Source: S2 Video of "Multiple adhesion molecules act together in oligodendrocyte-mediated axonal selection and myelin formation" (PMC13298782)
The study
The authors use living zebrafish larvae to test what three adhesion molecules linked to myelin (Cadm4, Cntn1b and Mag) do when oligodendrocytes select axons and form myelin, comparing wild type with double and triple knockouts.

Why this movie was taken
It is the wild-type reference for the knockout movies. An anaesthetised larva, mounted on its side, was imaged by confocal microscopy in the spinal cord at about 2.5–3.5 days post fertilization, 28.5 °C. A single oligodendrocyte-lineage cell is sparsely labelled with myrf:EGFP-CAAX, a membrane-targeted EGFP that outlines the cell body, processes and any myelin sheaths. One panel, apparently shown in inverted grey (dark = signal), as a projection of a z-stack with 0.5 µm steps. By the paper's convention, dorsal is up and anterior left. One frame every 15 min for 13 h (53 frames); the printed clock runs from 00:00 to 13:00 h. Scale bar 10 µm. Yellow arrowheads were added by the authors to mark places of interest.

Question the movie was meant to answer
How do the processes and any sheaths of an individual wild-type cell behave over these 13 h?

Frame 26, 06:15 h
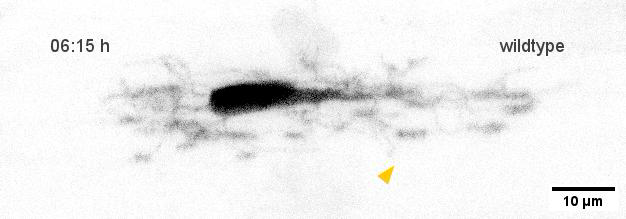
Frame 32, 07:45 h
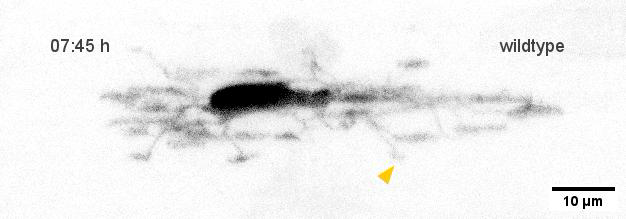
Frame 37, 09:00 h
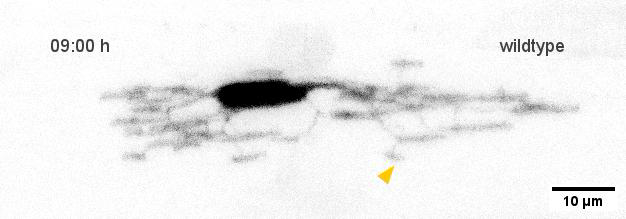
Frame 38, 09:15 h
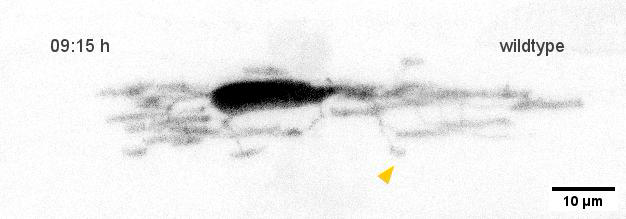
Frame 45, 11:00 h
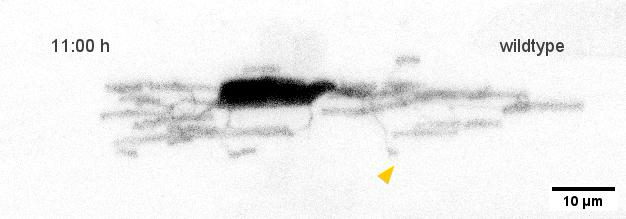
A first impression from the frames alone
The three short, non-growing feet lie at one dorsoventral level, as if one shared target permits holding but not extension. From about 05:45 the three most ventral contacts sit at nearly the same dorsoventral level, spaced roughly 17–25 µm apart along the tract. All three stay about 2–6 µm long for hours. Strips only about 3–4 µm more dorsal join or lengthen to 10 µm or more. One of the three, at the arrowhead, shrinks and is lost by 12:15. The notes treat these feet as separate cases of failed growth. Their alignment suggests that the target sets the limit: the cell may be sampling one poorly permissive axon three times, or meeting a row of neuronal cell bodies or the tract border. Different depths could be superimposed in the projection, so a shared target is inference.

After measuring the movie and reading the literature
Short myelin contacts align, but cause untested
In one wild-type myelin-forming cell, three short contacts sit at nearly the same height in a flattened image, but they have different fates, an equally short contact sits elsewhere, and none of five other cells showed such a row, so a single shared target is not supported although it cannot be ruled out.

The two tests that would decide this cannot be run: the movie is a projection, so collinearity in depth is lost, and neither axons nor neuronal cell bodies are labelled. A third test, on slope, came out against my first reading and is withdrawn below.

A young oligodendrocyte tries many contacts, lengthening some and withdrawing others. In this one wild-type cell the three most ventral contacts do share a level: in the 25 frames where all three were measurable, their spread averaged 0.38 µm over about 40 µm of cord. All three are short, with medians of 4.0, 5.2 and 2.7 µm. Only two of three fail to grow: the one beneath the soma reaches 6.5 µm, while the posterior one shrinks and is gone at 12:15. Two strips 3-4 µm more dorsal are longer, 9.5 and 17.4 µm, as the reader said.

I had argued that neighbouring sheaths slope, so that one axon could not join the feet. Measuring eight sheaths, only two slope clearly and six are nearly horizontal, including the one right above the middle foot. A shared horizontal axon is therefore possible, and I raise its probability to about 12%.

Other evidence still favours separate contacts (about 65%). Three contacts show three fates. A similarly short foot, median 4.3 µm, persists about 14 µm more dorsally. A sister sheath advanced about 8.5 µm and its tip came within about 1 µm of the anterior foot's level, though beyond that foot and about 1.4 µm above it where they overlap. Choosing the lowest three contacts favours clustering: 7-25% of uniform draws are as tight, but only 1-3% if a clear gap above is also required, which counts against pure chance.

None of five other movies shows such a row. In the second wild-type cell the ventral row elongates and the short contact is dorsal. In the cntn1b/mag knockout, marked contacts at three different levels stay short or are lost. Short contacts often lie at an edge of the arbor, so an edge or distance effect (about 20%) remains open; I did not test it.

The paper shows this cell in Fig 2G and reports about 10% sheath retraction in wild type, without discussing level. The nearest opened paper, PMC7523326, shows slow, stalled and pruned nascent sheaths that differ with labelled axon type.

Seen: alignment, shortness and differing fates in one cell. Untested: why they are short. What is left as new is a single unexplained alignment.

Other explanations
1. One poorly permissive axon contacted three times: about 12%. For: DV range 0.38 µm in 25 frames; most local sheaths are horizontal (6 of 8); one cell can ensheath several domains of one axon. Against: fates differ; F2 tilts in 30 of 30 frames; the sole evidence is projected level. Not testable here.

2. Edge of the tract, neuronal cell bodies or a general effect of distance: about 20%. For: all three are the most ventral contacts and the dorsal foot is the most dorsal, so short contacts lie at both edges of this cell's arbor; in S3 the most ventral foot also stays short and in S6 the short one is dorsal. Against: processes reached more ventrally at frames 18-24 (to about y 175); feet are bars, not the cups or spheres of cell-body wraps; S6's ventral row elongates. Seen only as a trend by eye; not tested against distance.

3. Imaging artefact creating the feet: about 3%. Against: present in tens of frames and in Fig 2G; jitter moves all three together (frames 37-38).

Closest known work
Nearest: PMC7523326 (opened, passages read). Zebrafish nascent sheaths of 2-5 µm followed over 3 h on labelled axons: mostly 0.2 µm/h or less on Rohon-Beard axons, up to 1.7 on CoPA, stalls and retractions on ventral reticulospinal axons; available space not a major driver. Same: slow, stalled, lost and fast nascent sheaths, target-dependent. Differs: axons identified; not sister contacts of one cell.

PMC10198724 (opened, passages read): one cell ensheaths the same axon domain repeatedly, sometimes several domains on an axon; most attempts lost. Shared fate of sister domains not reported in what I read.

PMC6912162 (opened, passages read): targeting and growth controlled separately within a cell; cell-body wrapping rare in wild type.

PMC13592707, PMC4580335, PMC13676743: abstracts only.

Left as new: only the level of three contacts in one cell, whose meaning is untested.

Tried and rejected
Slope argument: the claim that local axons slope -0.12, so one axon cannot join the feet, rested on two sheaths and failed on eight. Withdrawn.

Component tracking gave F1 false growth to 9 µm because the descending sheath entered its window; replaced by restricted ridge fits.

Posterior-sheath fits in frames 24-34 jump between two adjacent segments, so its lengthening was not used as simple growth.

The uniform null assumes the contact number and independence. S6 and S3 windows are hand-placed; some frames drop to part of a sheath (e.g. S6 5.7 µm at frame 44). No distance-versus-length test was made.

